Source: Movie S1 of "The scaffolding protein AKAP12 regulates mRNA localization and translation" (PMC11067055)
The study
The authors work on migrating endothelial cells and on factors that may act on messenger RNAs in particular parts of the cell. They study the plasma-membrane-associated scaffolding protein AKAP12 and the tyrosine kinase ABL2, both previously linked to the actin cytoskeleton, and use siRNA knockdown to test what each does in endothelial cell shape and sprouting.

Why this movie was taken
It is part of the loss-of-function tests of cell shape. Live endothelial cells expressing Lifeact-GFP (green, labels filamentous actin) are cultured on a monolayer of fibroblasts, which are not labelled. Three panels, side by side: left, siCTRL (control siRNA); middle, siAKAP12; right, siABL2. The paper defines filopodia as thin protrusions rich in F-actin. 50 frames; the printed clock runs from 00:00 to 04:05, with no unit given (probably min:s, so about 5 s per frame). Scale bar 20 µm.

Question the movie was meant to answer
Do the number, length and behaviour of filopodia differ between control cells and cells transfected with siRNA against AKAP12 or ABL2, and if so, how?

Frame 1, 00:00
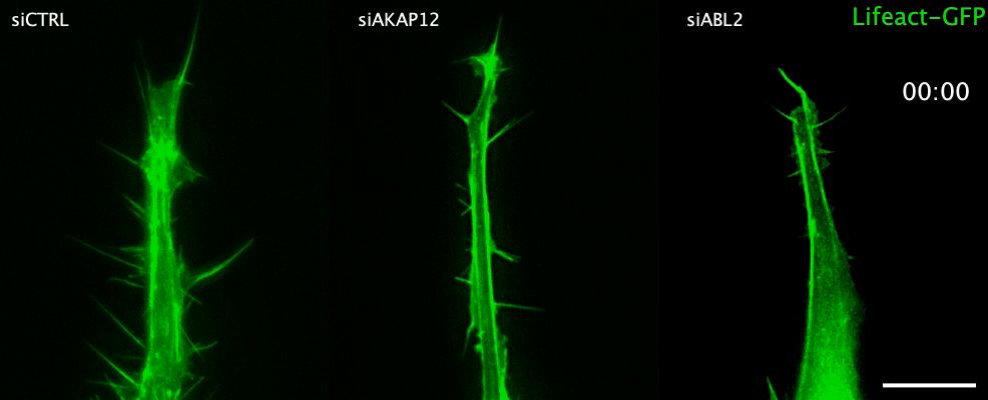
Each panel shows an endothelial cell extending a long, narrow process, much like the leading end of a vascular sprout, over unlabelled fibroblasts. Two actin systems build it. Lifeact-GFP marks long cables along the shaft, probably contractile actomyosin bundles that bear tension and keep the process slender, and thin bundles projecting from its membrane, the filopodia. In other cells, filopodia grow as formins or Ena/VASP add actin at their tips, while fascin crosslinks the filaments and rearward flow and disassembly shorten them; in sprouts they probe matrix and neighbours. AKAP12, a membrane scaffold for kinases such as PKA and PKC (PMC3395252), and ABL2, which binds actin and signals to its regulators, could act on initiation, elongation or stability, and the knockdowns test this.

At the start, the control cell bristles with filopodia along both flanks and at its tip, the longest roughly 17–19 µm and one at the tip running out of view, plus a small web-like protrusion beside an actin-rich swelling. The siAKAP12 process is thinner, with fewer, mostly shorter filopodia and a compact actin-rich tip. The siABL2 cell keeps strong edge cables, but its short filopodia cluster near the tip, leaving the broadening rear almost bare. One cell per condition at one instant cannot separate knockdown from cell-to-cell variation, nor reveal turnover.

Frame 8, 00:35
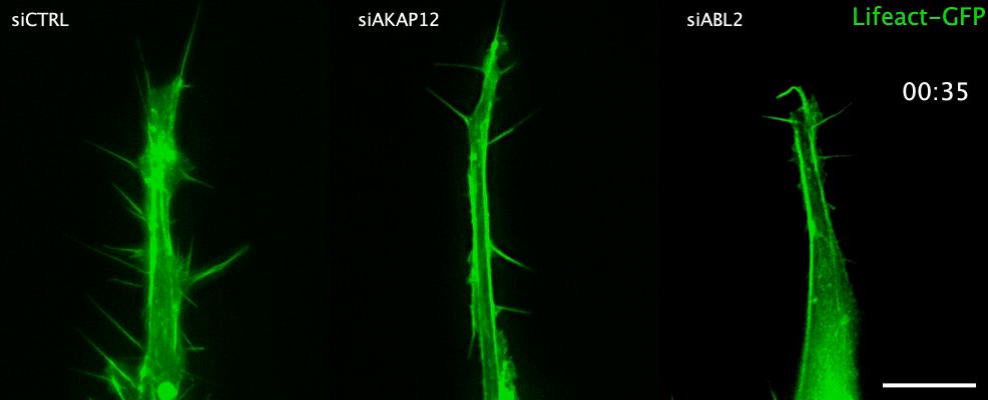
Filopodia are turning over on all three cells within tens of seconds (if the clock is min:s), while the shaft cables barely change. The control cell keeps most of its long filopodia, so these bundles are probably well crosslinked or anchored. Its web-like protrusion thins, leaving a filopodium, and new spikes rise beside the thick lateral one. At its rear a round, actin-rich body swells from about 1 to 4 µm across, probably a bleb or an actin-coated membrane invagination rather than a filopodial structure.

The siAKAP12 cell can still make long filopodia: one behind the tip lengthens from about 6 to 11 µm, a plausible rate for actin assembly at its end. A second, already projecting from the web around the compact tip, extends another 3–4 µm within 25 s while the web withdraws and exposes its base, ending near 11 µm. The apical one grows out of view. Meanwhile, several short flank filopodia disappear and one long one shortens. The earlier impression of mostly short filopodia was therefore a momentary state.

The siABL2 cell's apical filopodium folds into a hook: its outer half swings rearward by 6–7 µm within about 30 s, so its end is not held. Buckling or twisting of the actin shaft could do this, as shown in other cells (PMC8960877). Short spikes beside it disappear, while one flank spike and the left side filopodium extend. The rear stays nearly bare, suggesting that initiation is restricted there.

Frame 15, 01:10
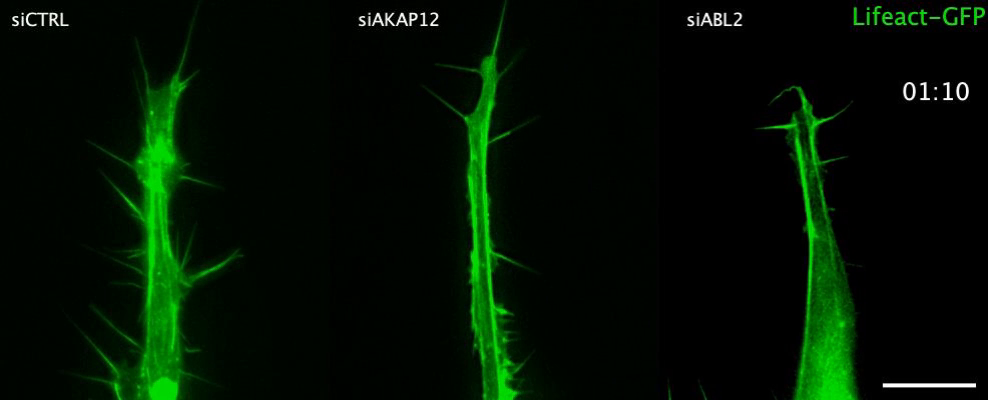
All three cells keep their main filopodia and remodel the smaller ones, so lifetimes differ widely within each cell. In the control cell, one filopodium on the left flank grows steadily from about 11 to 15 µm, near 0.1 µm/s if the clock is min:s, as expected if tip assembly outpaces rearward flow. A small cluster behind it shortens, and the thick lateral bundle frays at its end, suggesting that it contains several loosely joined filopodia. The round body at the rear keeps swelling, to 6–7 µm, nearly the width of the process; steady rounding favours pressure-driven expansion of membrane over bundle assembly.

In the siAKAP12 cell, a flank filopodium of about 7 µm is lost while the ragged actin-rich edge at the rear resolves into a comb of short spikes, and a filopodium beside the tip lengthens to about 8 µm. Initiation therefore continues here; whether the rear spikes can elongate is the open question.

The siABL2 cell's hooked filopodium thins in its outer part but stays bent, so the fold is not quickly relaxed. Its left side filopodium keeps lengthening, from about 8 to 9–10 µm, so tip assembly can outpace rearward flow in this cell too. The visible rear gains only one faint spike, although filopodial tips enter from outside the field, from this cell or a neighbour.

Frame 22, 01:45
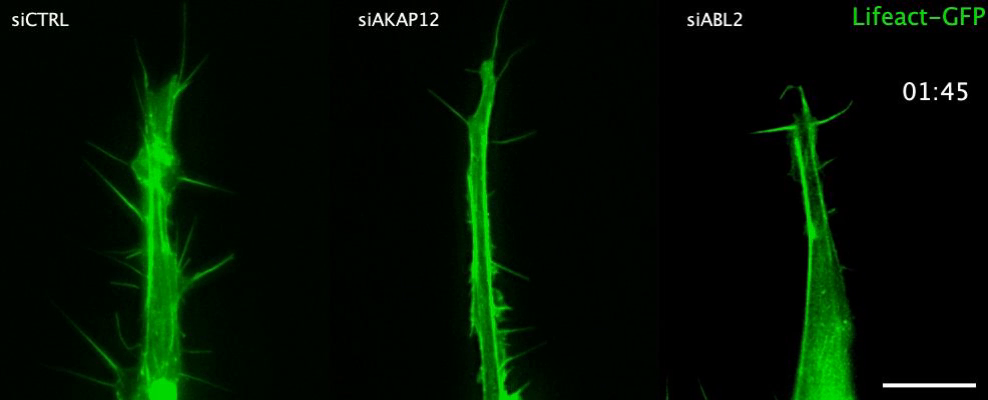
All three cells keep exchanging filopodia, but the balance of growth and loss differs among them. In the control cell, the left-flank filopodium that was already growing gains another 4 µm, and one on the right flank reaches about 12 µm. Near the rear, one filopodium shortens and curls, probably losing tension or support, while its neighbour extends to roughly 20 µm. The thick lateral bundle shortens and loses its frayed end. The round body at the rear holds its size, so its swelling has stopped.

The siAKAP12 cell answers the earlier question: two rear spikes elongate to about 8–10 µm, so elongation remains possible. On one side of the tip a filopodium collapses from about 10 to 4 µm, mostly within 10–15 s, while the one opposite lengthens to about 11 µm. A flank filopodium shortens by about 3 µm, presumably as rearward flow or disassembly outpaces tip assembly.

The siABL2 cell loses small filopodia but not its main ones: the hook's outer part withdraws, a flank spike roughly halves and the faint rear spike shrinks, yet the left side filopodium gains another micrometre, to about 10–11 µm. Elongation and stability are therefore not lost everywhere; too few new filopodia seems the likelier limit. The right margin of its broad rear has crept inward by about 3 µm since the start while the left cable holds, so the process is narrowing as well.

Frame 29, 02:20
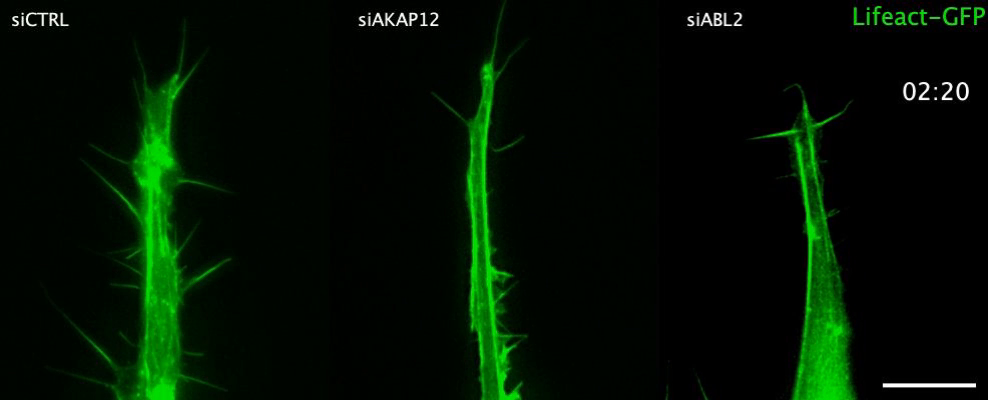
The siAKAP12 cell is now reorganising its filopodia more than losing them. Along its rear flank, one filopodium shortens steadily from about 9 to 5 µm and another from about 11 to 5 µm, while their bases become broader and actin-rich, the first with a small web. Retracting bundles are probably merging with a protruding membrane edge, perhaps through branched actin. Between them, a short spike pivots toward the tip and lengthens to about 7 µm, so growth and collapse coexist within a few micrometres.

The control cell's longest filopodium reaches about 24 µm, while the one at its tip, which had run out of view, retracts steadily to about 13 µm. Tip assembly has presumably fallen below rearward flow in one bundle and not in the other. The curled one near the rear withdraws to a stub, supporting loss of support before retraction. The round body at the rear begins to shrink and its outline roughens, as expected if actomyosin is pulling swollen membrane back.

The siABL2 cell keeps two side filopodia near the tip, the left one now about 11 µm, and its faint hook. It loses one flank spike and raises another of 4–5 µm, so initiation is sparse, not abolished. The small actin spot at its rear brightens and lies closer to the margin, mainly because the margin creeps in toward it; no filopodium forms there.

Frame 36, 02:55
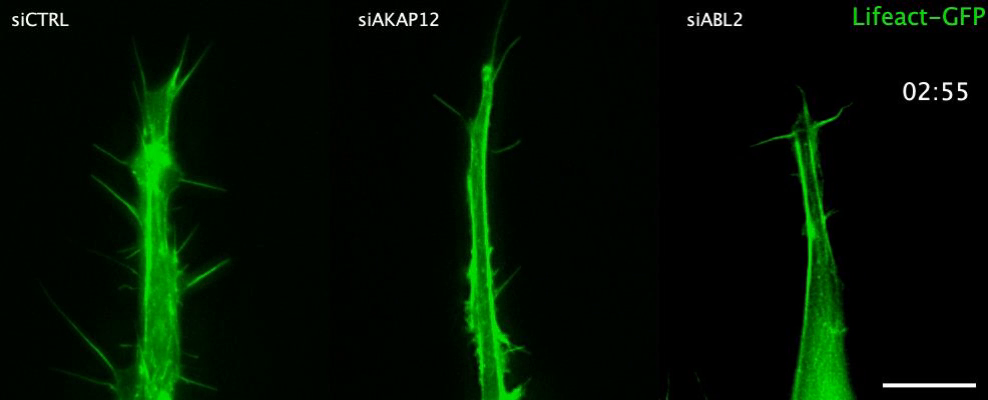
Filopodial retraction now dominates even in the control cell, so its filopodia are long without being static. The left-flank filopodium that had been growing shortens by about 4 µm, presumably because tip assembly has slowed below rearward flow or disassembly. At the tip, the retracting filopodium loses another 3–4 µm while its neighbour lengthens slightly, and the longest rear filopodium persists. The round body at the rear has shrunk to a small remnant, a life of a few minutes at most; a bleb being retracted or a collapsing invagination would both fit, and actin cables become visible where it lay.

The siAKAP12 cell continues to convert flank filopodia into short, actin-rich membrane bumps: one rear filopodium collapses to a stub, and the opposite flank becomes scalloped. This fits a local shift from bundled to branched actin, though Lifeact cannot distinguish them. Farther back, two bundles with separate bases have met at their ends to form a V. The pivoting spike still extends, to about 8 µm, so bundle elongation is not blocked.

The siABL2 cell loses the hook's bent end, leaving a short spike, and the flank spike it had just raised drops to a stub mostly within the last 10 s. Its two side filopodia endure. The rear actin spot stretches into a short line ending in a tiny nub at the margin, so actin accumulation there still does not yield a lasting filopodium.

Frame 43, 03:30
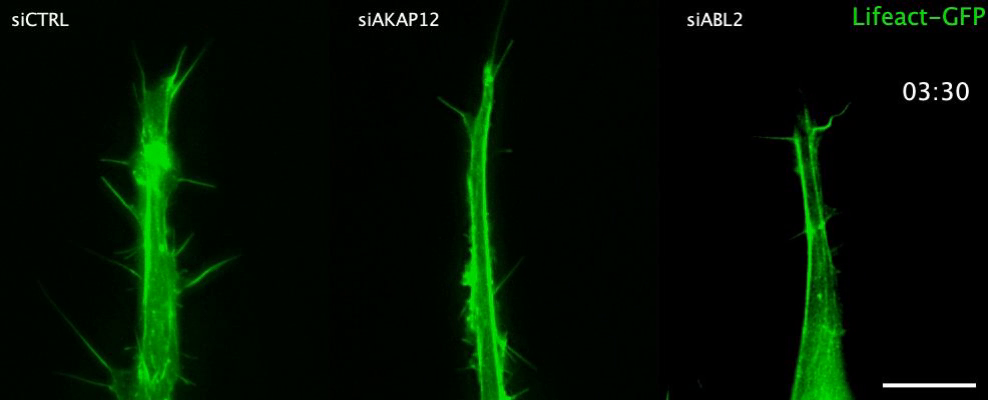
The siAKAP12 cell is rearranging its rear filopodia rather than only losing them. The two bundles joined at their ends let their junction slide inward over about 30 s (if the clock is min:s), and they end as two spikes splaying from nearly one base, the longer reaching 8–10 µm. Adhesion or crosslinking probably zippered them together, with their bases drifting. On the opposite flank, rounded actin-rich bumps swell and then small spikes appear among them, so the earlier conversion of filopodia into bumps is not one-way. The pivoting spike grows to about 9–10 µm, while a flank one near the tip fades to a faint remnant, by retraction or defocus.

The control cell loses about 2 µm from several flank filopodia and from the retracting one at its tip, but its thick lateral bundle gains a similar amount and a left-flank neighbour brightens along its length, by growth or by coming into focus.

The siABL2 cell's right side filopodium bends sharply while its end barely moves, suggesting compression against a held tip; twist built up in the actin shaft can add to such buckling in other cells (PMC8960877). The apical spike fades, the left side filopodium shortens slightly as it swings toward the tip, and a new spike of about 4 µm rises from the left edge. The rear adds no long filopodium.

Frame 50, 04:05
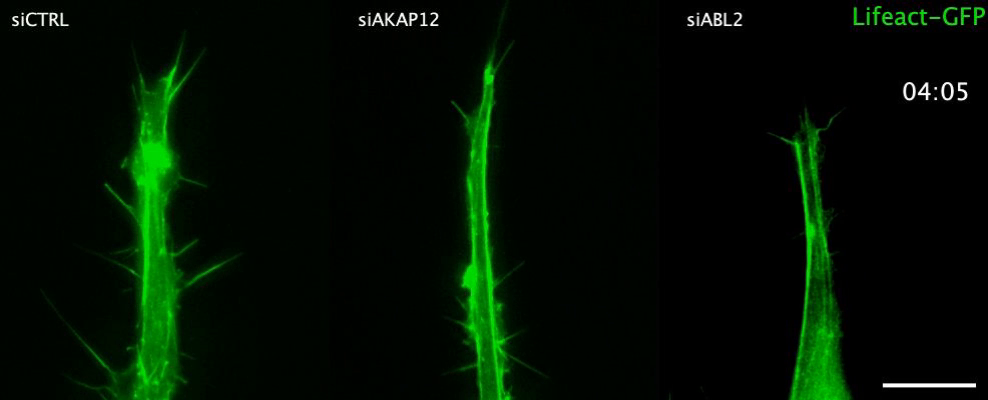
By the end, all three cells are still turning filopodia over, and even the siABL2 cell's durable ones are yielding. Its left side filopodium shortens from about 9 to 6–7 µm while swinging toward the tip, and the bent one thins as its end, held for minutes, slips inward by 1–2 µm. The spike on the left edge lengthens slightly, then fades within about 15 s, so new bundles here form but are poorly sustained. The line of actin at the rear margin fades without a filopodium. The left corner of the leading end has withdrawn by about 5 µm since the start, so loss of filopodia and retraction of the process go together in this cell.

The siAKAP12 cell's scalloped rear flank gives several distinct spikes, the longest about 8 µm, and keeps one compact actin-rich bump, while the opposite rear filopodium reaches about 12 µm. Bumps may supply actin or crosslinkers to new bundles, but the largest one makes no spike.

The control cell's filopodium on the left of its swelling, about 7 µm long, kinks and collapses to a stub within about 15 s, while the one at its tip that had been retracting reverses and regains about 3 µm.

These single cells suggest sparse, mostly short filopodia after ABL2 loss and fewer, much remodelled ones after AKAP12 loss, against more numerous and longer control filopodia; replicates must confirm this.

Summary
Each endothelial process combines long actin cables, which probably bear tension, with membrane filopodia that lengthen when tip assembly outpaces rearward flow and disassembly, and shorten when it does not. Lifeact-GFP shows this balance shifting within tens of seconds (if the clock is min:s). The control cell carries filopodia along its whole flank. Several persist for minutes, and one rear filopodium exceeds 20 µm by 02:20 and stays long to 04:05, although others, at the tip and left flank, retract at near 0.1 µm/s. A round actin-rich body also swells at its rear to 6–7 µm by 01:10 and is nearly gone by 02:55. The siAKAP12 cell makes filopodia over 10 µm near its tip by 01:10. One collapses by 01:45, others shorten, and the apical one stays long but faint, while its rear passes through short spikes (01:10), broad actin-rich bumps (02:55) and distinct spikes again (04:05). The siABL2 cell keeps a few filopodia near its tip, one growing from about 6 to 11 µm by 02:20 before shortening; it loses its hook by 02:55 and forms only tiny, brief spikes on its broad rear. Its leading end also withdraws and its rear narrows throughout.

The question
The movie answers partly. At sampled times the control cell carries roughly 10–18 filopodia longer than about 1.5 µm, the siAKAP12 cell 5–9 and the siABL2 cell no more than about 6, over broadly similar visible lengths. The siABL2 cell differs most clearly: its filopodia are sparse, confined mainly to the tip and mostly 10 µm or less, and new ones are poorly sustained, although one side filopodium elongates for over two minutes, so elongation itself is not blocked. The siAKAP12 cell has about half the control number in this pair and somewhat shorter ones overall, but it can still build long ones (01:10, 04:05) and many short spikes. Its distinctive behaviour is remodelling between spikes and bumps (02:20, 02:55, 04:05). Control filopodia also retract and curl. One cell per condition, with parts outside the field, cannot show that knockdown caused these differences.

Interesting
1. The siABL2 leading end withdraws by about 5 µm on one side and the rear narrows by 2–5 µm, almost entirely at one margin, while a bright spot on the opposite cable stays in place, which argues against stage drift. Excess contractility is possible: in cultured endothelial cells ABL2 depletion raises RhoA activity, but it also raises Rac1 activity, spreading and elongation (PMC7996118), so the direction is not predicted simply. Retraction: fairly confident; cause: speculative. Test with ROCK inhibition, myosin imaging and ABL2 rescue.

2. The siAKAP12 cell loses filopodial length near its tip while its rear regains spikes, some among bumps. AKAP12 may help position or stabilise bundles along the process. Pattern: moderately confident; AKAP12 role: low. Track filopodia in many cells with fascin and Arp2/3 markers, with siRNA-resistant AKAP12.

3. The control cell's round body swells in about a minute, holds, and shrinks over the next minute or so. It could be a bleb, or an inverse bleb, a membrane invagination that gains an actomyosin shell in sprouting vessels (PMC9944300). Event: confident; identity: unknown. Image a membrane marker and myosin in three dimensions.

4. The siABL2 cell's right side filopodium buckles while its end stays within about 1 µm for roughly three minutes, as if its tip were attached. Moderately confident. Image talin or paxillin with labelled fibroblasts.

